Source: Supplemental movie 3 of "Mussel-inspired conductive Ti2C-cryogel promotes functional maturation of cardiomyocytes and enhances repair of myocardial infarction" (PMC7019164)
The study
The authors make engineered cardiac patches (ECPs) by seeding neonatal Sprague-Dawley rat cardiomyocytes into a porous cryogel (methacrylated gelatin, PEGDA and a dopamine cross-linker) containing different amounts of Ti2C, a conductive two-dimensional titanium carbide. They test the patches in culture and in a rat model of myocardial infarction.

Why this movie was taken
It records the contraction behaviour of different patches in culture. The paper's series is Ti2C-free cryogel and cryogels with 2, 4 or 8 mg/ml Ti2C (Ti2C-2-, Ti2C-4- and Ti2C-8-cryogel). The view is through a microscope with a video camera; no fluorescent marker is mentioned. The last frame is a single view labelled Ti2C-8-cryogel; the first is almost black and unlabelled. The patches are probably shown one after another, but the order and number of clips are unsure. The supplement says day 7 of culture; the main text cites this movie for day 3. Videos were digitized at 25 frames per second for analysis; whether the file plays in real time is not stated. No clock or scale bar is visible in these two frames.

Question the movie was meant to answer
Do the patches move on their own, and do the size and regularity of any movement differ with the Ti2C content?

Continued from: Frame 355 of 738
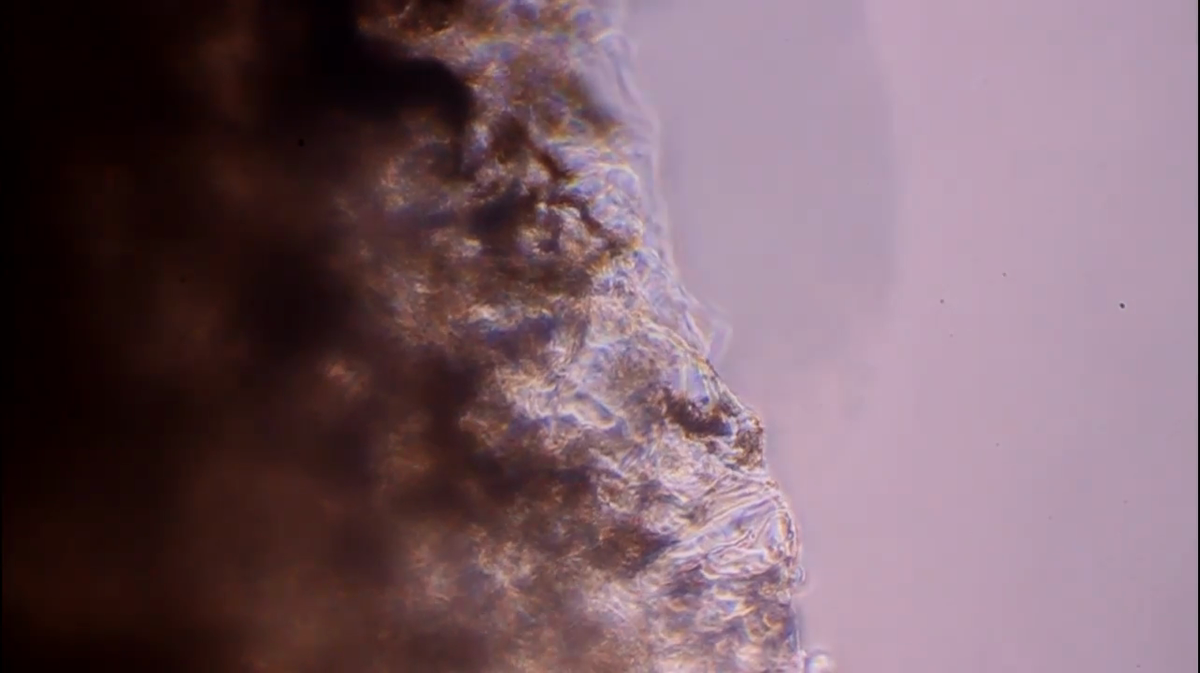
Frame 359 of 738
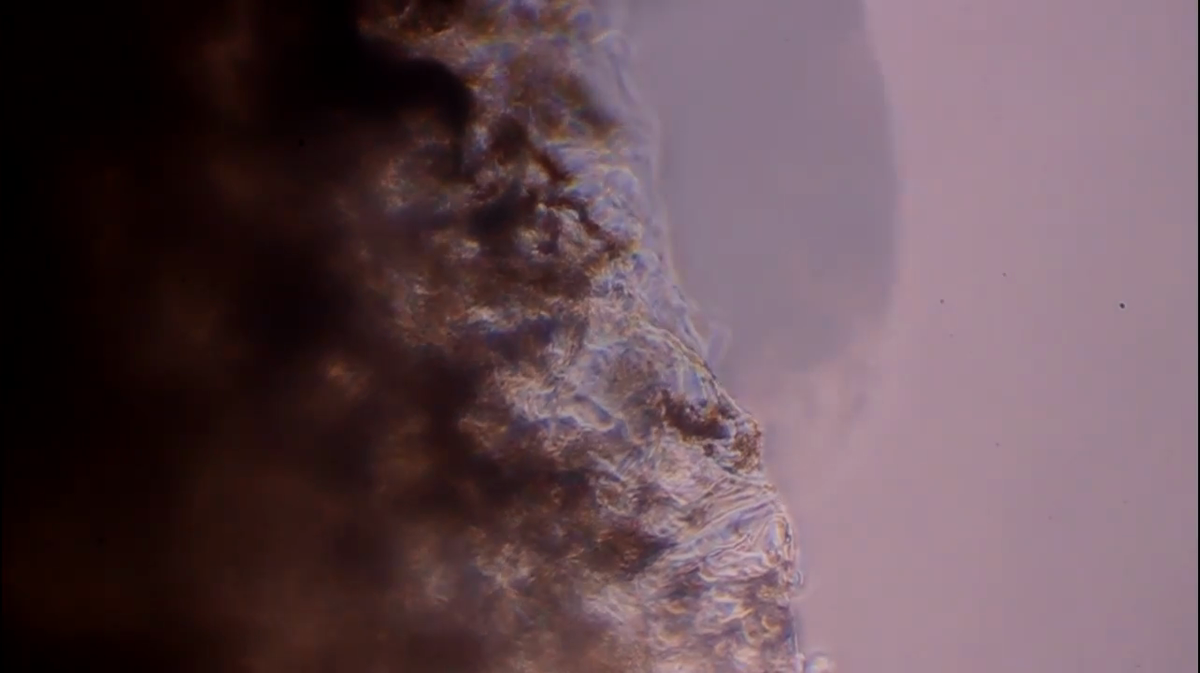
The Ti2C-2 patch begins another pull just as it fades. Its clump and folds are at rest at frame 355 and have slid about half of their usual distance inward by 359. If playback is real time, this comes a little under a second after the previous contraction, in keeping with the slower rhythm since the pause. The cells that moved the rim before are probably being recruited again by a fresh rise in calcium.

The smooth, rounded shadow deepening beside the margin belongs to the incoming patch, and it is not quite still. Its widest part settles slightly inward between 355 and 357 and is just starting outward again at 359, so it may already be moving on its own rhythm, although its outline is faint. It is probably a thick part of the next scaffold blocking transmitted light, with the texture below it forming a fringe. The darkening is the dissolve and not tissue spreading. The next dose, 4 mg/ml, is likely but not yet labelled, and its beating cannot be judged from so small a change.

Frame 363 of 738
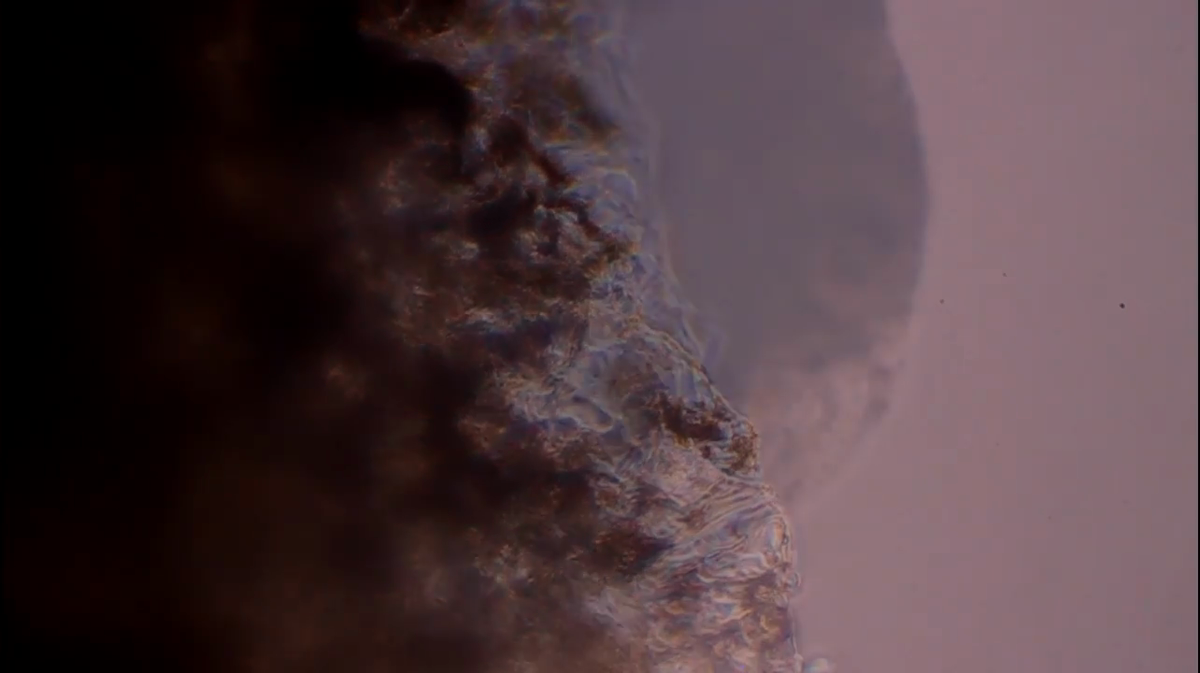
The incoming patch is moving, and its displacement is several times larger than that of the Ti2C-2 patch. Its rounded margin and the folded fringe below it swing outward together, most of the way within the first frame or two and only slightly further by 363, a distance of about 2.5% of the view width. If playback is real time, that is about 0.1 seconds of fast motion followed by slowing.

Such speed rules out growth or swelling and fits a beat: either elastic recoil as crossbridges release, or contraction deeper in the gel pushing or bending this edge outward. Body and fringe moving together suggests force reaching much of the patch, but a stage jolt is possible, since the fixed specks may belong to the outgoing clip or the optics. A return and repeat would settle it.

The fading Ti2C-2 patch meanwhile completes the inward part of its own beat: its clump and folds are close to their usual furthest position by 363. The two patches move in different directions and by different amounts, so neither movement is a disturbance of the assembled film.

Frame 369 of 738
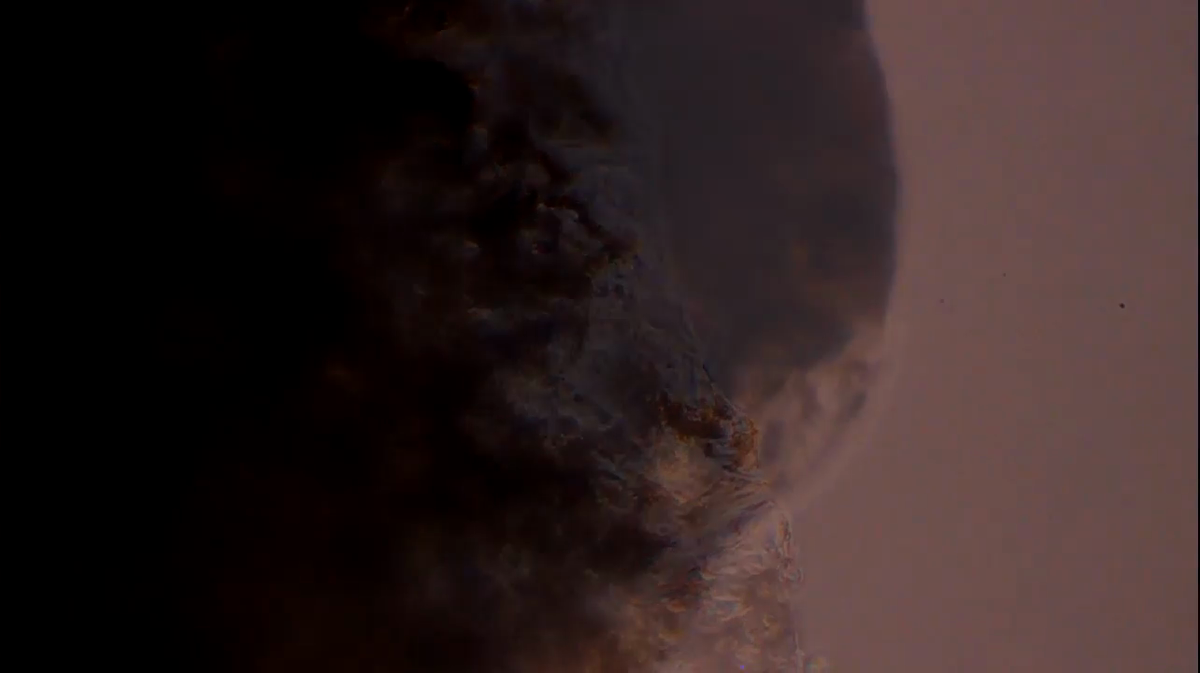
The incoming patch now completes a return stroke, which makes a beat more likely: its rounded margin and folded fringe start slowly back from frame 363, move fastest between 365 and 367, and almost stop by 369. If playback is real time, the main part of the return takes about 0.15 seconds, hardly longer than the outward swing.

A cardiomyocyte twitch usually shortens faster than it relaxes, because release of calcium is quicker than its clearance; in rat engineered heart tissue the two phases lasted about 67 and 92 milliseconds (PMC4160570). Here the two strokes are too alike to say which is the active one. Shortening could draw this edge inward, or could bend or push it outward from hidden tissue. Stage motion is not excluded, because the persistent speck may lie in the optics. One cycle does not establish rhythm.

The fading Ti2C-2 patch reaches the peak of its own beat near 364 to 365 and is beginning to recoil by 367. This comes about 0.9 seconds after its previous peak if playback is real time, so it keeps up its slightly slower rhythm to the end.

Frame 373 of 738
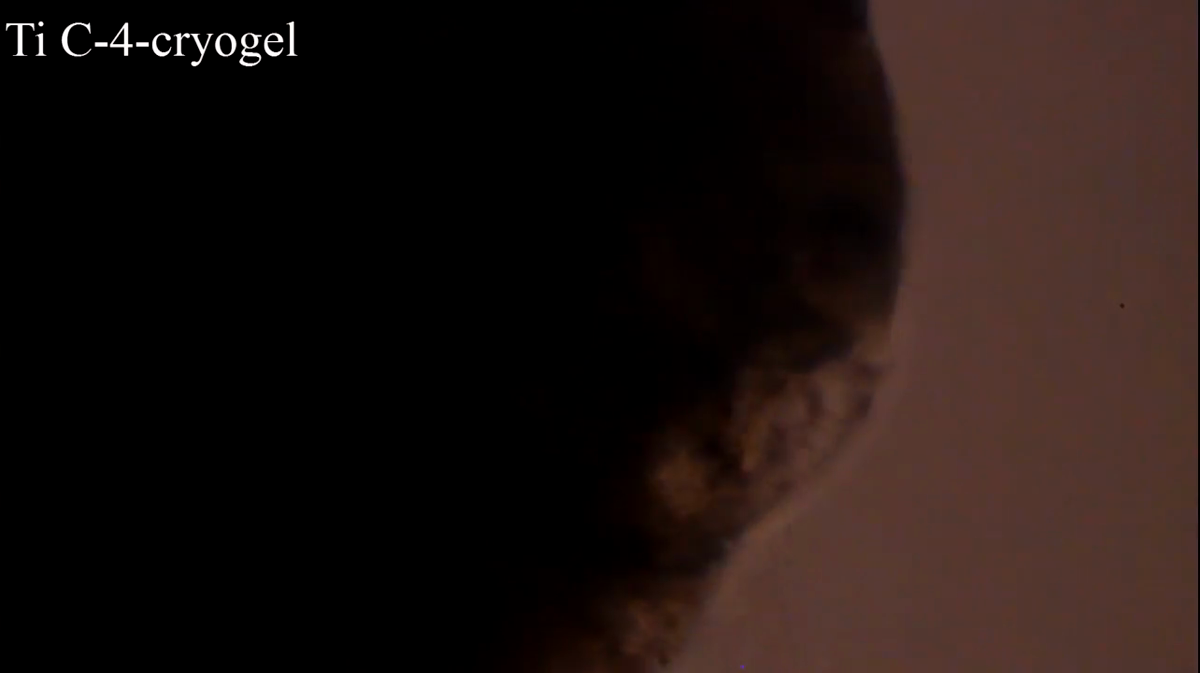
The Ti2C-4 patch, now identified by its label, begins a second outward stroke. Its rounded margin barely moves from frame 369 to 371, then steps outward by 372 and sits further out at 373, with a smaller shift in the fringe and the smallest in its lowest part. A second stroke after a return and brief rest fits a new wave of calcium release in cardiomyocytes that are coupled well enough to move much of the scaffold.

If playback is real time, the strokes start about 13 to 14 frames apart, a little over half a second. That is about 1.8 beats per second, within the usual neonatal range. The step coincides with the end of the dissolve, so one interval is only a first estimate.

The persistent speck stays at the same place in both clips, so it probably lies in the optics and cannot exclude stage motion; the unequal shift of margin and fringe argues against a simple one. Ti2C may aid coupling here, but different patches could also differ in cell density or thickness.

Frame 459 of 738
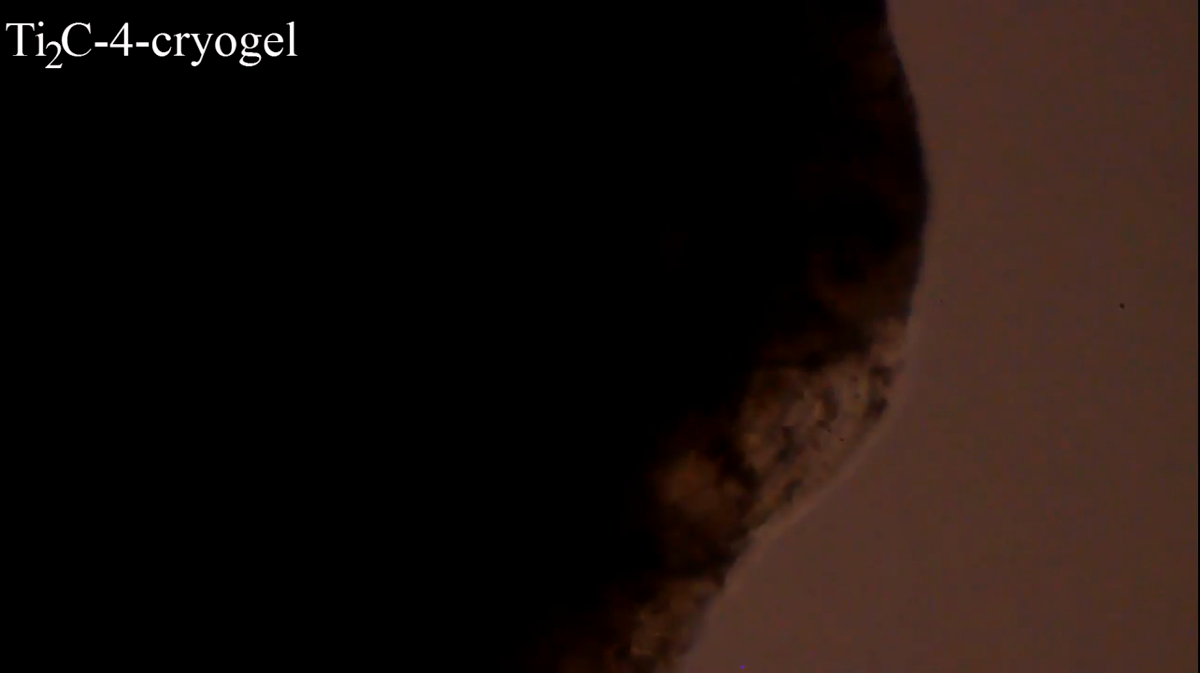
The Ti2C-4 patch beats steadily. Its rounded margin swings outward and back six times between frames 373 and 459 and is out again at the end, with successive outward strokes 13 to 14 frames apart. If playback is real time this is one beat about every 0.55 seconds, or 1.8 per second, with almost no variation that the frame rate could resolve. Each stroke covers the same distance, about 2.7% of the view width at the widest part, several times the movement of the Ti2C-2 rim.

Such even timing and size suggest that a single pacemaking group leads and that its excitation reaches the same cells every time. The edge spends about half of each cycle out and half in, so the muscle has little rest between beats.

The patch also deforms: the widest part of the margin moves furthest, the fringe about half as far and the lowest fringe about a third. A plain stage shift cannot do this, so force within the gel is probably bending or rocking the patch. The outward and inward strokes take nearly equal times, so the movie does not show which is shortening and which is relaxation.

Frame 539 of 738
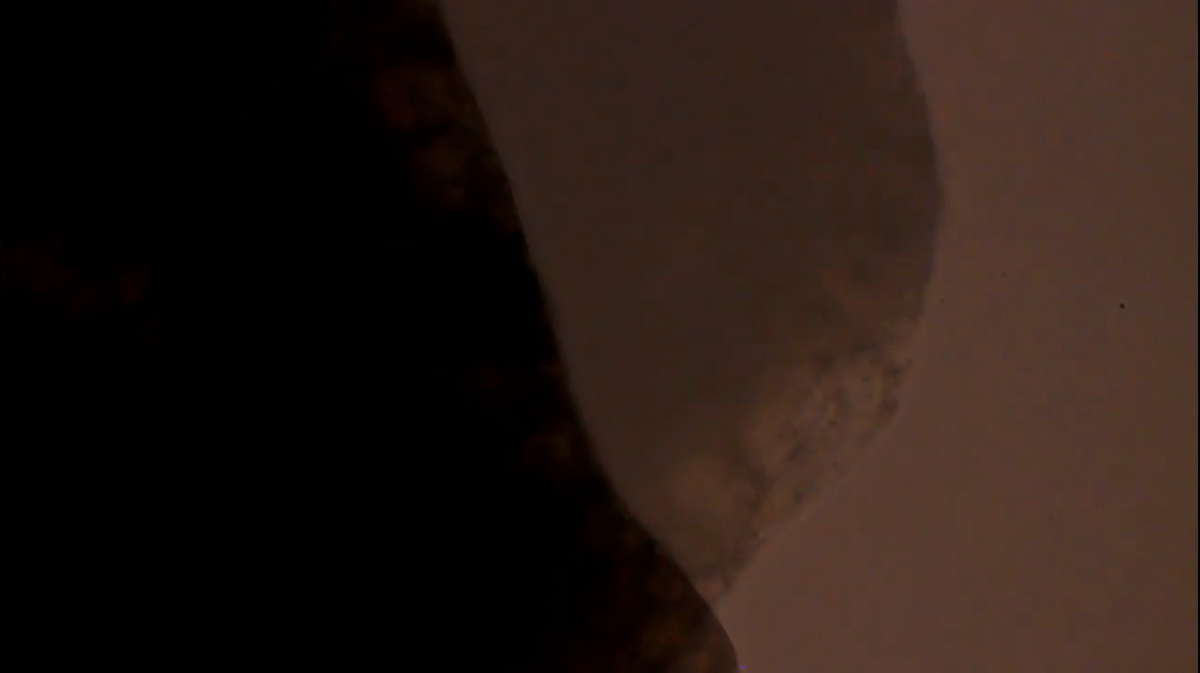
The Ti2C-4 patch keeps its steady beat until the last half second. Its margin swings out and back four more times, then starts a fifth outward stroke near frame 525, still 13 to 14 frames apart and unchanged in size. Over the whole clip the interval varies by only about 2%, so this muscle is firing as one regular, well-coupled unit.

The final beat is different. Near frame 531 the margin begins to ease inward as usual, but it reverses, moves out a second time by 535 and stays there to 539, about half as far again from its inward position as in any earlier beat. The fringe and the upper margin are carried out in similar proportion. This could be an early extra beat adding to the one before it, a stroke that is larger and longer than usual, or a shift of the patch or stage as filming stopped; the fading image does not settle which. I favour a change in the beat only weakly.

The apparent clearing of the interior is this patch fading out, not shrinkage. A fourth patch, probably Ti2C-8 but not yet labelled, is appearing, and its smooth margin has not visibly moved.

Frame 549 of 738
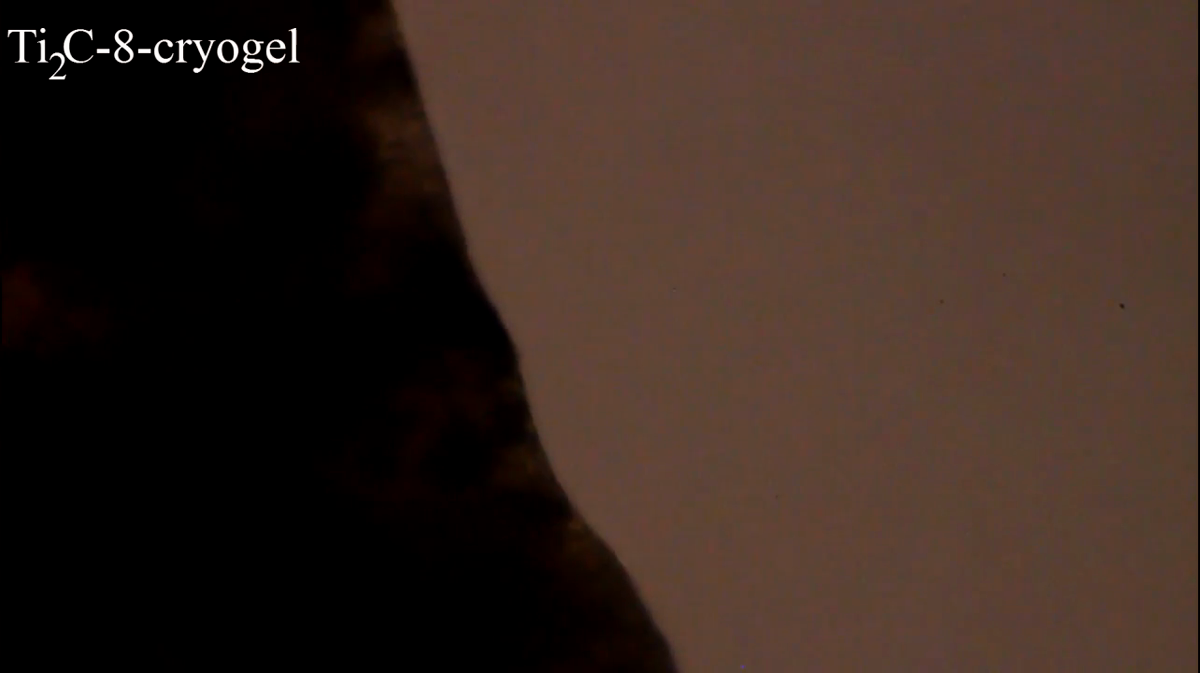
The Ti2C-8 patch, now identified by its label, makes a fast inward stroke that fits cardiomyocytes contracting together. Its margin holds still from frame 539 to 544, draws inward along its whole visible length by 547, and moves a little further by 549. If playback is real time, most of the stroke takes at most 0.12 seconds, as expected when calcium release drives rapid shortening, and far too fast for swelling or cell crawling.

The pull is uneven: the upper and lower edges retreat further than the middle, so a fairly straight margin becomes kinked around a bulge. Faint texture deep in the patch shifts the same way. That deformation is hard to get from stage motion alone and suggests force spread through much of the gel, with stiffer or less active tissue perhaps at the bulge.

No recoil is visible yet, and the end of the dissolve could conceal a cut. Neither rhythm nor any advantage over Ti2C-4 is established.

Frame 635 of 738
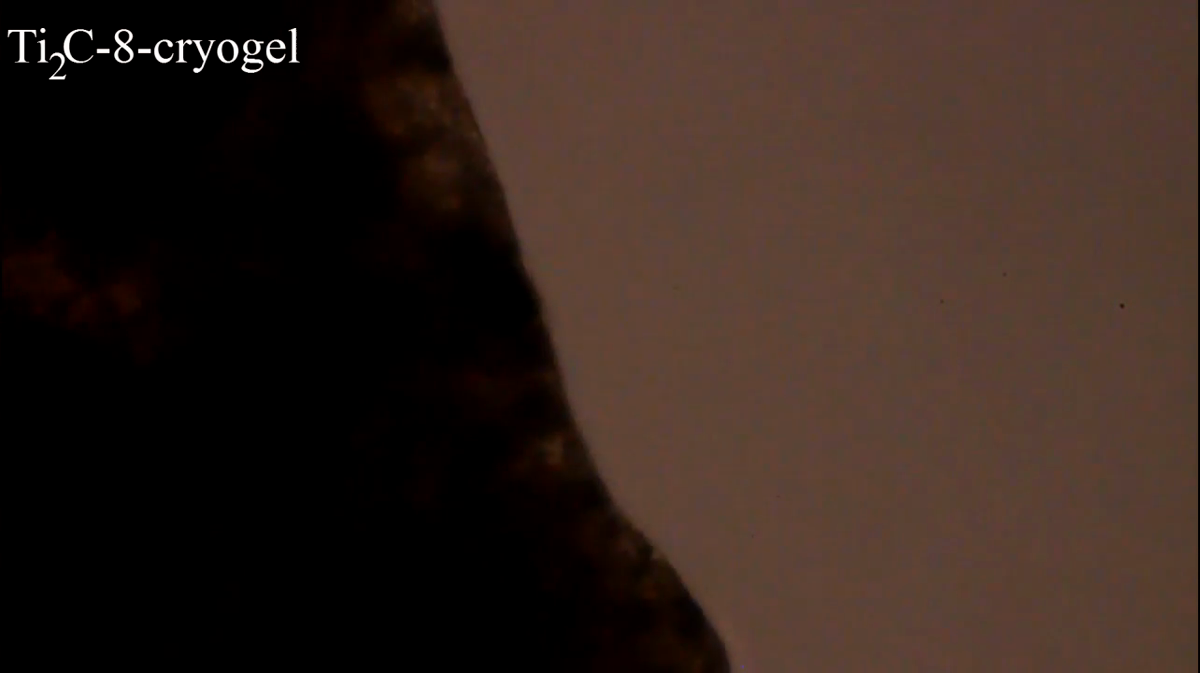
The Ti2C-8 patch beats strongly and unevenly. It recoils from the inward stroke seen earlier by about frame 557 and then makes four more complete beats, with inward pulls starting near frames 569, 588, 602 and 622 and recoil after each. If playback is real time, the gaps between these pulls are about 0.74, 0.57 and 0.81 seconds, so a short interval falls between two longer ones. Each pull takes about 0.1 seconds and each recoil rather longer, as expected when calcium must be cleared before the elastic gel springs back.

The margin retreats by 4 to 6% of the view width, about twice the excursion of Ti2C-4. It kinks in the same way each time, because the edge at the bulge retreats about a quarter less than the stretches just above and below, and it straightens on recoil. Light patches inside also dim and return, probably as pore walls tilt or crowd together. This reproducible deformation is hard to explain by stage motion and suggests that the same cells are recruited each time, even though the timing varies. Most of the visible body moves, but attributing that to conductivity remains a guess.

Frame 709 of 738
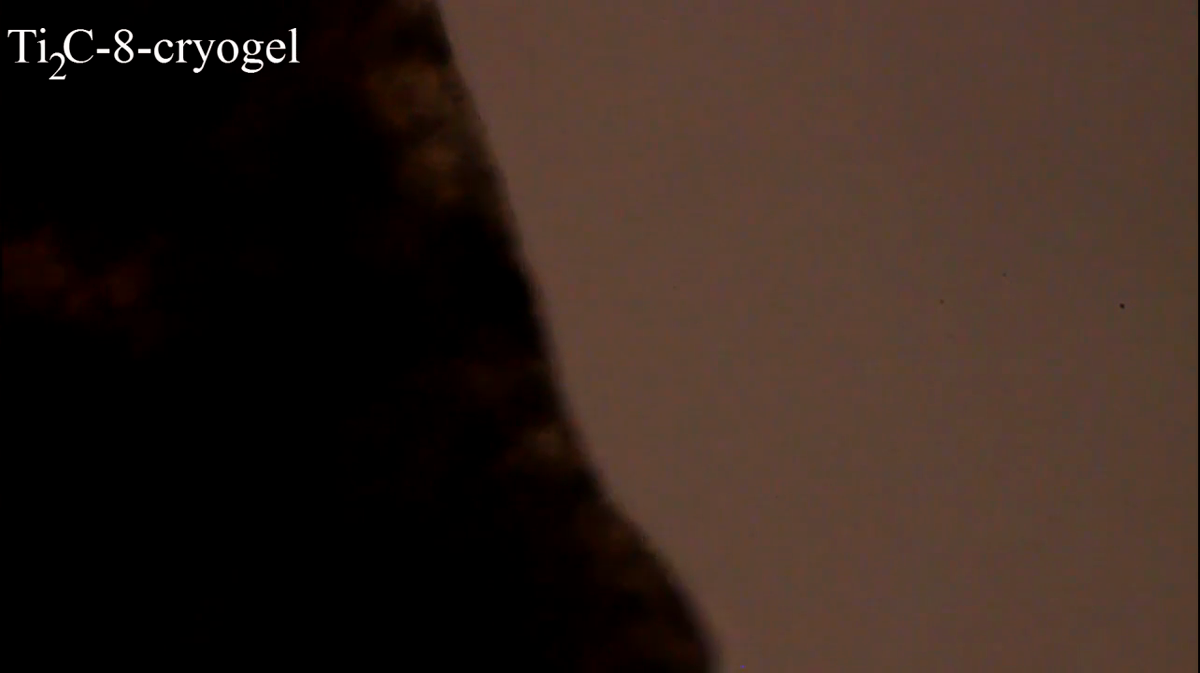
The Ti2C-8 patch makes three more full beats and then pauses. Inward pulls start near frames 637, 653 and 670, about 0.6 to 0.7 seconds apart if playback is real time, each reaching the same depth and reproducing the kink around the bulge before the margin recoils. The shape recovers every time, so the same coupled cells are probably recruited and the gel is elastic enough to reset them, without lasting contracture.

After the last recoil, complete by about 681, the margin makes no further pull for a full second. It only creeps slowly outward, probably as the gel and tissue ease toward their resting length, and then bulges out slightly in the last frames before 709. At 709 the lower margin has moved inward and the whole edge is smeared, so another pull is probably beginning, some 1.6 seconds after the start of the one before.

The beating is therefore strong but not regular: strokes of similar size come at uneven intervals, with one long pause. The smooth creep and the absence of any frozen stretch make an edit an unlikely cause of the pause. A pacemaking group that falters, or excitation that fails to reach this region, could produce it; the movement cannot tell these apart.

